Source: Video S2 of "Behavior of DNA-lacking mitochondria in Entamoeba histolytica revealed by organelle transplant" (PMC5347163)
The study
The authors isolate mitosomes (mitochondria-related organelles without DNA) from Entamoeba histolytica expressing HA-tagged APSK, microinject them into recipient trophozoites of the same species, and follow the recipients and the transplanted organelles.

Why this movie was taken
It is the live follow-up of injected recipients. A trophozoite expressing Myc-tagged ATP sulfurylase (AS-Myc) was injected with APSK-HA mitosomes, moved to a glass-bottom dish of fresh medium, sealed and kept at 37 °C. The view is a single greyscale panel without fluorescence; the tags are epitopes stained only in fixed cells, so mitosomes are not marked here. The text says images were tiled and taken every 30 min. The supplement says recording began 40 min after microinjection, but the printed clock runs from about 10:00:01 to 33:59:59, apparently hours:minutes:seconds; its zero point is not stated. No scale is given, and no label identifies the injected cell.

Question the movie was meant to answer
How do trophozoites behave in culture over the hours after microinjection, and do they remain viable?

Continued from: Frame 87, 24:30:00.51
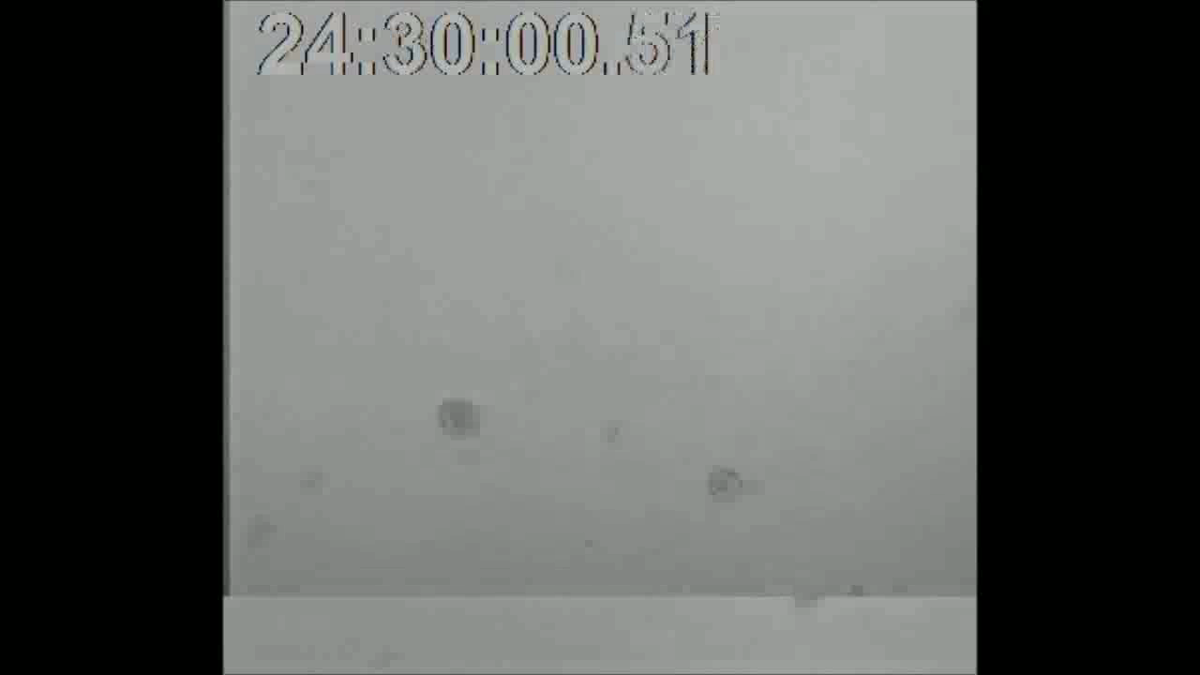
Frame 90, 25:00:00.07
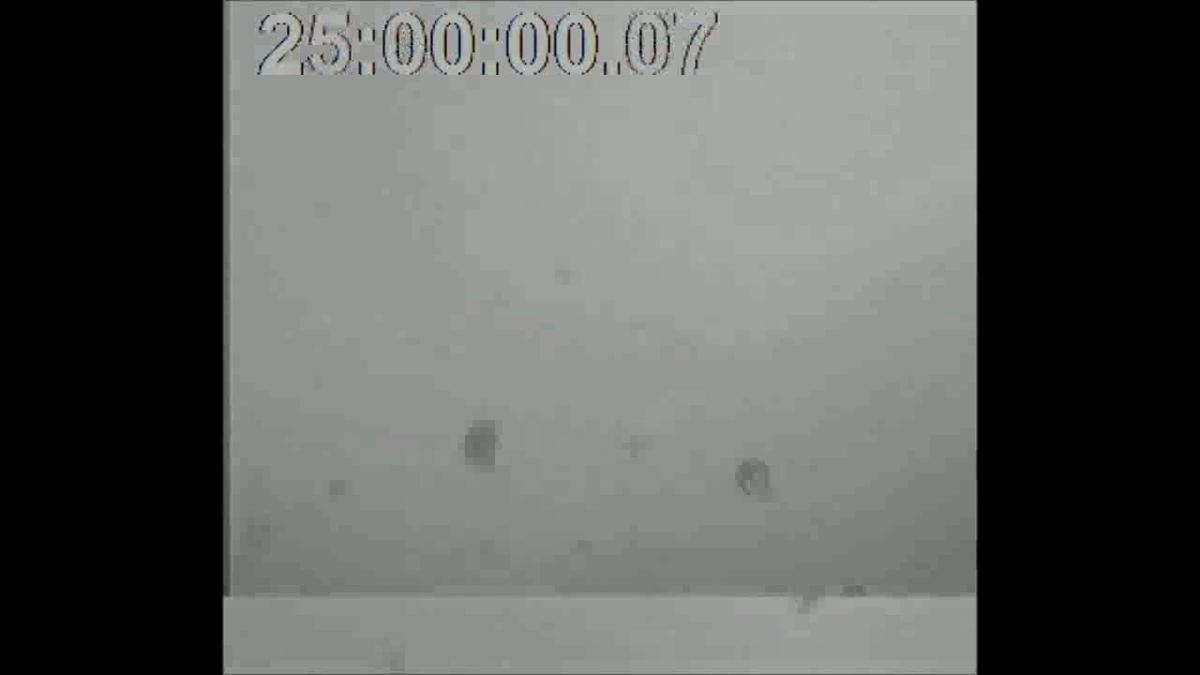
The sister trophozoites mostly ride the medium this time: both travel a little under one body width in 30 min, much like the suspended particles near them, while bodies stuck to the glass stay put. Their separation remains about seven widths, so the earlier spreading has paused. Each still departs sideways from the drift by a third to half a width, in opposite directions. Weak pseudopod activity or brief adhesion could cause that, but uneven flow could too, so this interval gives weaker evidence for crawling than the last few.

The slower sister changes from round to a narrow oval, long roughly across the drift, which could be cortical contraction and repolarization or simply turning. The other becomes slightly oval, and the speck beside it is no longer distinct; a faint bulge on its margin could be that speck still attached or a small lobe, so uptake is not shown. Its pale internal slit could be a vacuole or a focus effect. Both cells remain bounded, with no new furrow.

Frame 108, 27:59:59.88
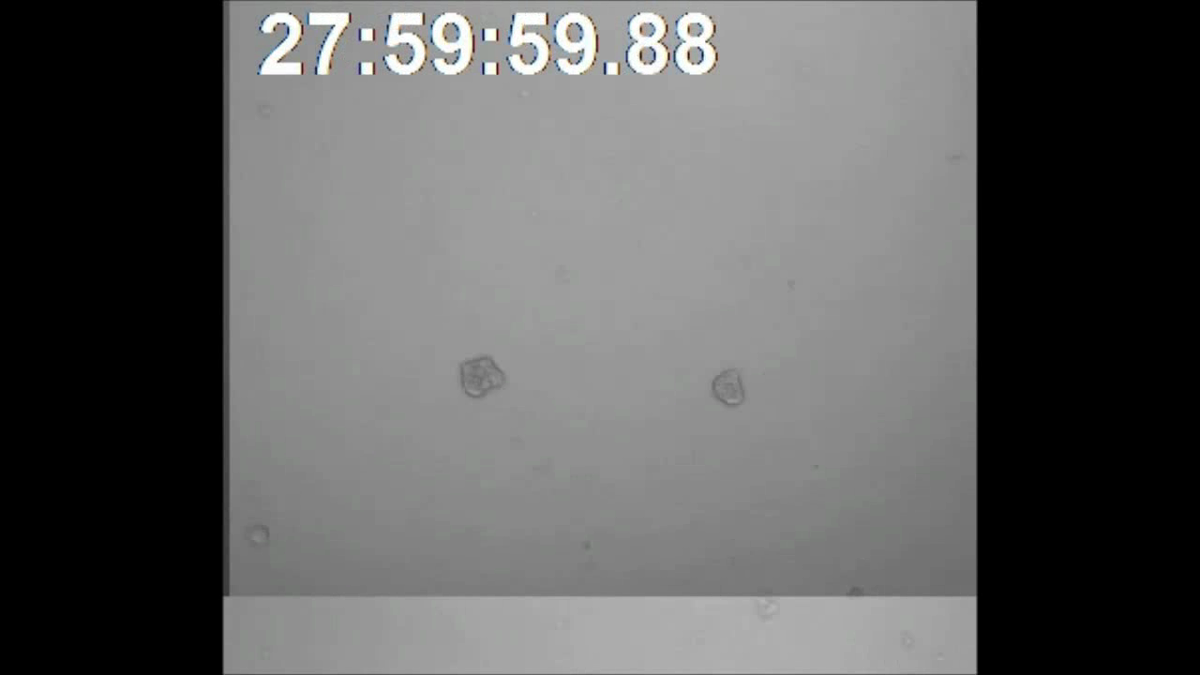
The sister trophozoites now very probably crawl actively, because both reverse direction and travel against the drift. From 26:00 to 28:00 the suspended debris, including the two-lobed particle until it leaves the field after 27:00, keeps drifting one way, while the ring and a stuck speck stay fixed. Over the same two hours the faster sister gains about three body widths, then turns toward its sibling's side. The slower one backtracks about one width by 27:30, then moves a little over one width on a new course. Their steps differ in timing and direction, so a single current at cell height, the alternative I raised earlier, now fits poorly.

The slower sister goes from round at 26:00 to elongated, then angular, and by 28:00 carries a blunt lobe on one flank, probably a pseudopod filled by cortical contraction and cytoplasmic flow. The faster one rounds, then becomes D-shaped. Sharper focus helps reveal these outlines, and the internal rings could be vacuoles or a nucleus. Neither cell shows a furrow or lysis some 6.5 h after separation, which supports viability.

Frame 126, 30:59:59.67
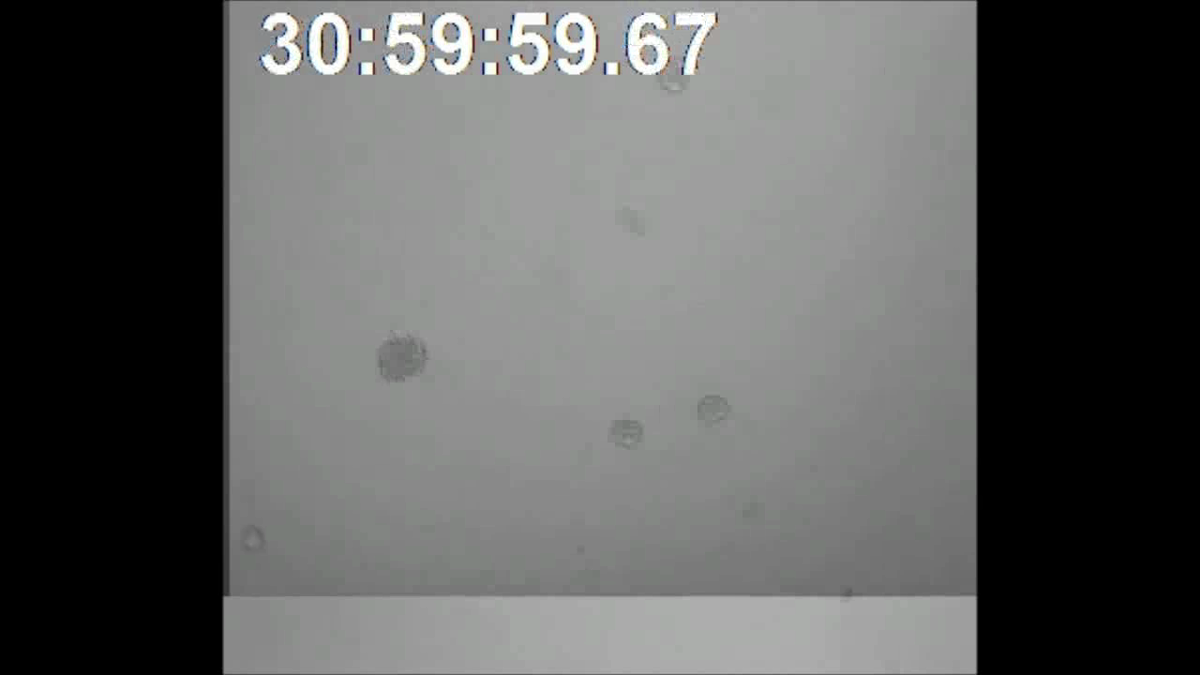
One sister has very probably divided again, about 7 h after the first separation, giving three trophozoites. The formerly D-shaped, faster and smaller cell is single at 28:00. By 28:30 two smaller, bounded bodies lie near its place, with no comparable neighbour close enough to explain the second; by 29:00 their estimated volumes together roughly equal the parent's. The furrow and nuclear division fell between time points. Seven hours is short beside population doubling times of 15 to 23 h in other work [PMC3149026, PMC6077601]. Because cytokinesis can run apart from the nuclear cycle [PMC2659751], this cell may have been born with extra genome copies, but that is a guess.

The new daughters separate to about three and a half body widths by 29:30, come back to under two by 30:30, then part again. From 29:00 suspended bodies sweep past at about four small-cell widths per half hour while the ring stays fixed. The daughters do not follow them, so adhesion and intermittent actomyosin crawling fit best.

The other sister moves about one and a half widths by 28:30, then lingers within about one width despite this current, so it is probably well attached. It remains undivided, and its outline area is over a third larger than just after birth, which points to growth. Its fuzzy margin at 31:00 suggests defocus, and no furrow shows.

A body cut by the field edge at 29:30 and a granular, cell-sized body near the margin at 30:30 and 31:00 are probably another trophozoite arriving, so not every cell seen from now on need belong to this family.

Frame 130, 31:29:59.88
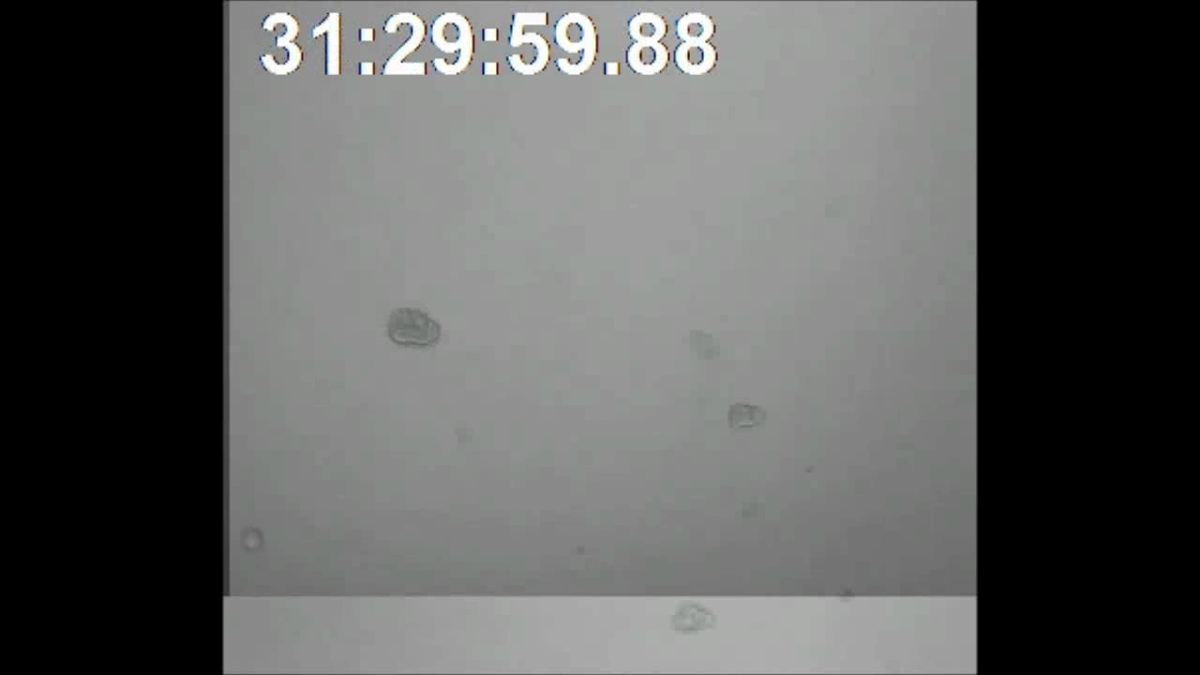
The undivided sister trophozoite is probably crawling. In 30 min it moves about two-thirds of a body width against the drift, while a suspended two-lobed body, which drifted in recently and is not the particle seen early on, travels more than four small-cell widths the other way and the ring and stuck specks stay fixed. The cell also changes from round to elongated, with a smooth, blunt bulge at one end, which could be a pseudopod filled by cytoplasmic flow. Its margin is now sharp, yet its outline still covers more than twice the area of each newer daughter, so defocus alone did not explain its size. It was born the larger of the first pair and has grown by roughly a third in the 10 h since, whereas the newer daughters halved the smaller sister. No furrow shows, so its earlier rounding has not led to division.

The two newer daughters can no longer be matched with certainty. The simplest reading is that one shifts about one width, while the other is carried about six widths, roughly along the drift, into the adjoining tile. That would be mainly passive transport after weak adhesion. The distant body could instead be a newcomer, since the cell-sized body near the field margin at 31:00 is no longer visible there. All three remain bounded.

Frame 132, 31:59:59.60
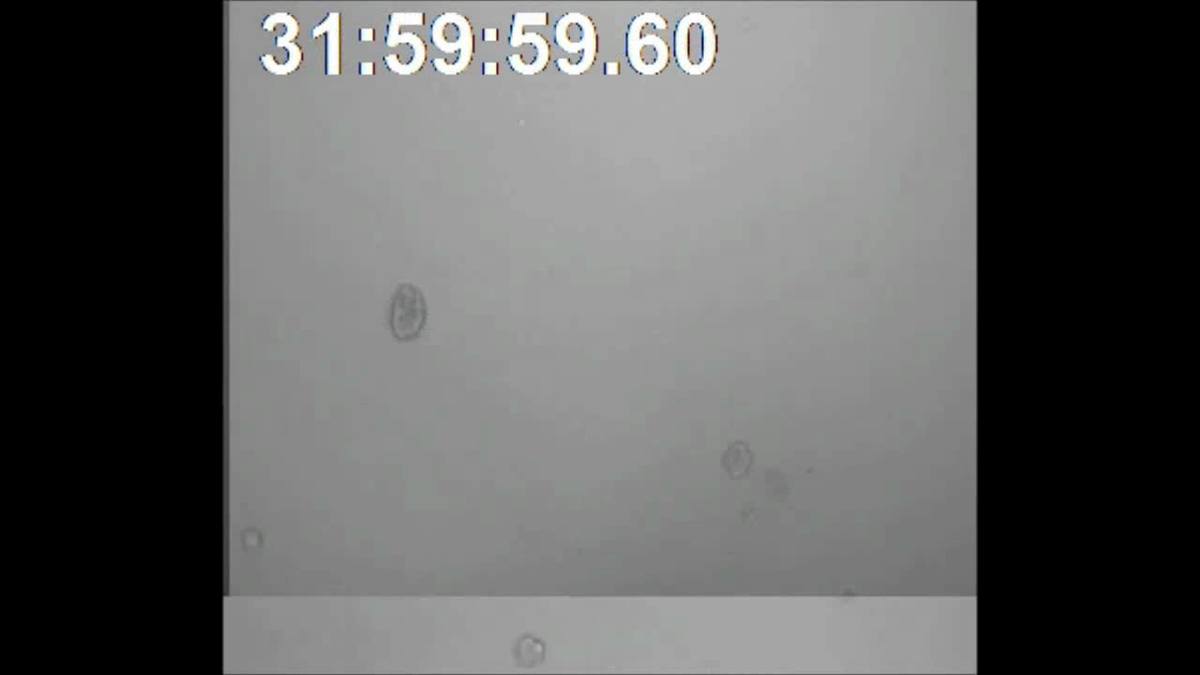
The trophozoite in the adjoining tile, probably one of the newer daughters, now appears to crawl actively. It travels about five body widths in 30 min, roughly across the path of the suspended two-lobed debris and opposite its sideways component, while the ring and stuck specks stay fixed. This weakens my earlier reading of mainly passive transport, although a different local current or a cell swap between time points remains possible. It also rounds up from an irregular oval.

The other small cell moves little more than one width, roughly along the drift, while the debris goes more than four; adhesion probably holds it back. It changes from blocky to a smooth oval, so cortical relaxation or turning could contribute.

The large undivided sister barely advances, slightly against the drift, and loses its blunt bulge as its long axis swings by about a right angle. Pseudopod withdrawal and repolarization fit, as does rotation. It has no furrow, and all three cells remain bounded.

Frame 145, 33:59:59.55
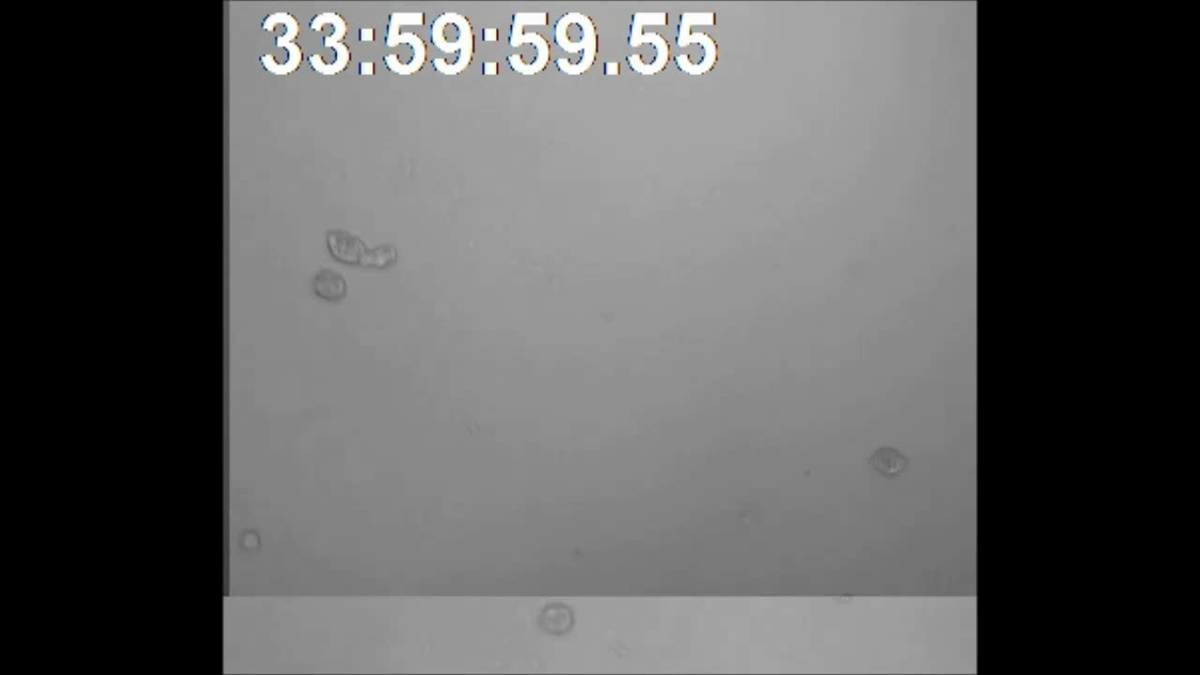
The large undivided sister has probably divided, about 11 h after its own birth, bringing the family to four trophozoites. It is a single compact body at 32:30. By 33:00 a smaller cell lies beside it, and the larger body has shrunk. At 33:30 the estimated volumes of the two roughly add up to the parent's, as fission predicts. Cleavage itself fell between time points, and one rival source remains: another body, partly hidden at the field margin at 32:30, lay about seven body widths away and could be a cell that crawled in. The shrinkage favours division.

The products are unequal. The smaller stays nearby and rounded, while the larger stretches into a spindle by 33:30 and at 34:00 has a deep waist between a broad and a narrow lobe. This could be a second furrow, perhaps because the parent was multinucleate, which is known in *Entamoeba*. A crawling cell with a large pseudopod would look similar, and separation is not seen; in other work a fifth of such constrictions reversed and the halves fused again [PMC2659751].

The adjoining-tile cell shifts one way by 33:30, then returns more than two widths and rounds up, while the ring stays fixed, which favours intermittent crawling. The other small cell moves nearly five widths by 33:00, then lingers. All remain bounded, so this presumed lineage is viable, but mitosome fate remains unseen.

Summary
*Entamoeba histolytica* trophozoites crawl by actomyosin contraction, which pushes cytoplasm into blunt pseudopods, and multiply by fission. Their mitosomes lack DNA and depend on imported nuclear-encoded proteins, but they are not visible here.

From 10:00 to about 20:00, one bounded, granular cell changed shape repeatedly and mostly moved with the medium, giving only weak evidence of motility. It was two-lobed by 20:00 and still joined at 21:00. By 21:30 it had very probably become two unequal cells, which moved apart. From 26:00 to 28:00 both sisters reversed direction and travelled against the drift, one with a blunt, probable pseudopod, so active crawling became very probable.

The smaller sister very probably divided by 28:30. The larger one grew further and probably divided by 33:00. At 34:00 four bounded cells remain, one deeply waisted. Daughter identities became less certain after 31:00, when cells moved far between time points and at least one other cell-sized body had entered the field. No cell in this presumed lineage visibly lysed.

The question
The movie answers it partly. The followed trophozoite and its presumed descendants stayed viable for 24 h on the printed clock: they kept their boundaries, moved and divided. The strongest evidence is the joined lobes at 20:00 to 21:00, the separated daughters at 21:30 and 22:30, the extra cell at 28:30, the reversals of direction by 28:00, and the four cells at 34:00. Cleavage in the later divisions fell between time points; for the last one, a body partly hidden at the field margin at 32:30 is a less likely source of the extra cell.

The authors' legend says this is the injected trophozoite and lists fissions at 10, 29 and 34 h. The last two roughly match the printed clock, while the first matches about 10 h after the first frame, so the legend seems to mix two zero points. Nothing in the image itself marks the cell as injected, and there is no uninjected control. One small lineage cannot give a survival rate. Mitosome retention, inheritance and function are not shown.

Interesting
1. The first division was unequal, about 1.3 to 1 in area, and the smaller sister divided first, about 7 h after separation against 11 h for the larger, so size alone did not set the timing. Seven hours is also short beside population doubling times of 15 to 23 h [PMC3149026, PMC6077601]. In *E. histolytica* cytokinesis is uncoupled from the nuclear cycle and gives unequal daughters [PMC2659751], so these cells may have carried extra nuclei or genome copies. I am fairly sure of the first interval, less so of the second, and not of the nuclear state. A live DNA dye and faster imaging could test this.

2. Clear directed movement appeared only after the first division. The earlier cell may have been recovering its adhesion or cortex after injection, or rounded for other reasons; sharper focus late in the movie may exaggerate the change. My confidence is moderate. Tracking injected, mock-injected and untouched cells beside inert beads would separate crawling from flow.

3. The first daughters stayed joined for at least an hour, whereas in other work the furrow led to separation in about five minutes [PMC4726151]; the later divisions each fell within half an hour. Weak attachment may have denied the first pair the traction that breaks the bridge. No third cell was near, and in *E. histolytica* 18 of 40 filmed divisions broke unaided while 14 used a helper cell [PMC2659751]. I am fairly confident that no helper was near, though one could have passed between time points. Second-scale imaging at different adhesion and cell densities would test this.

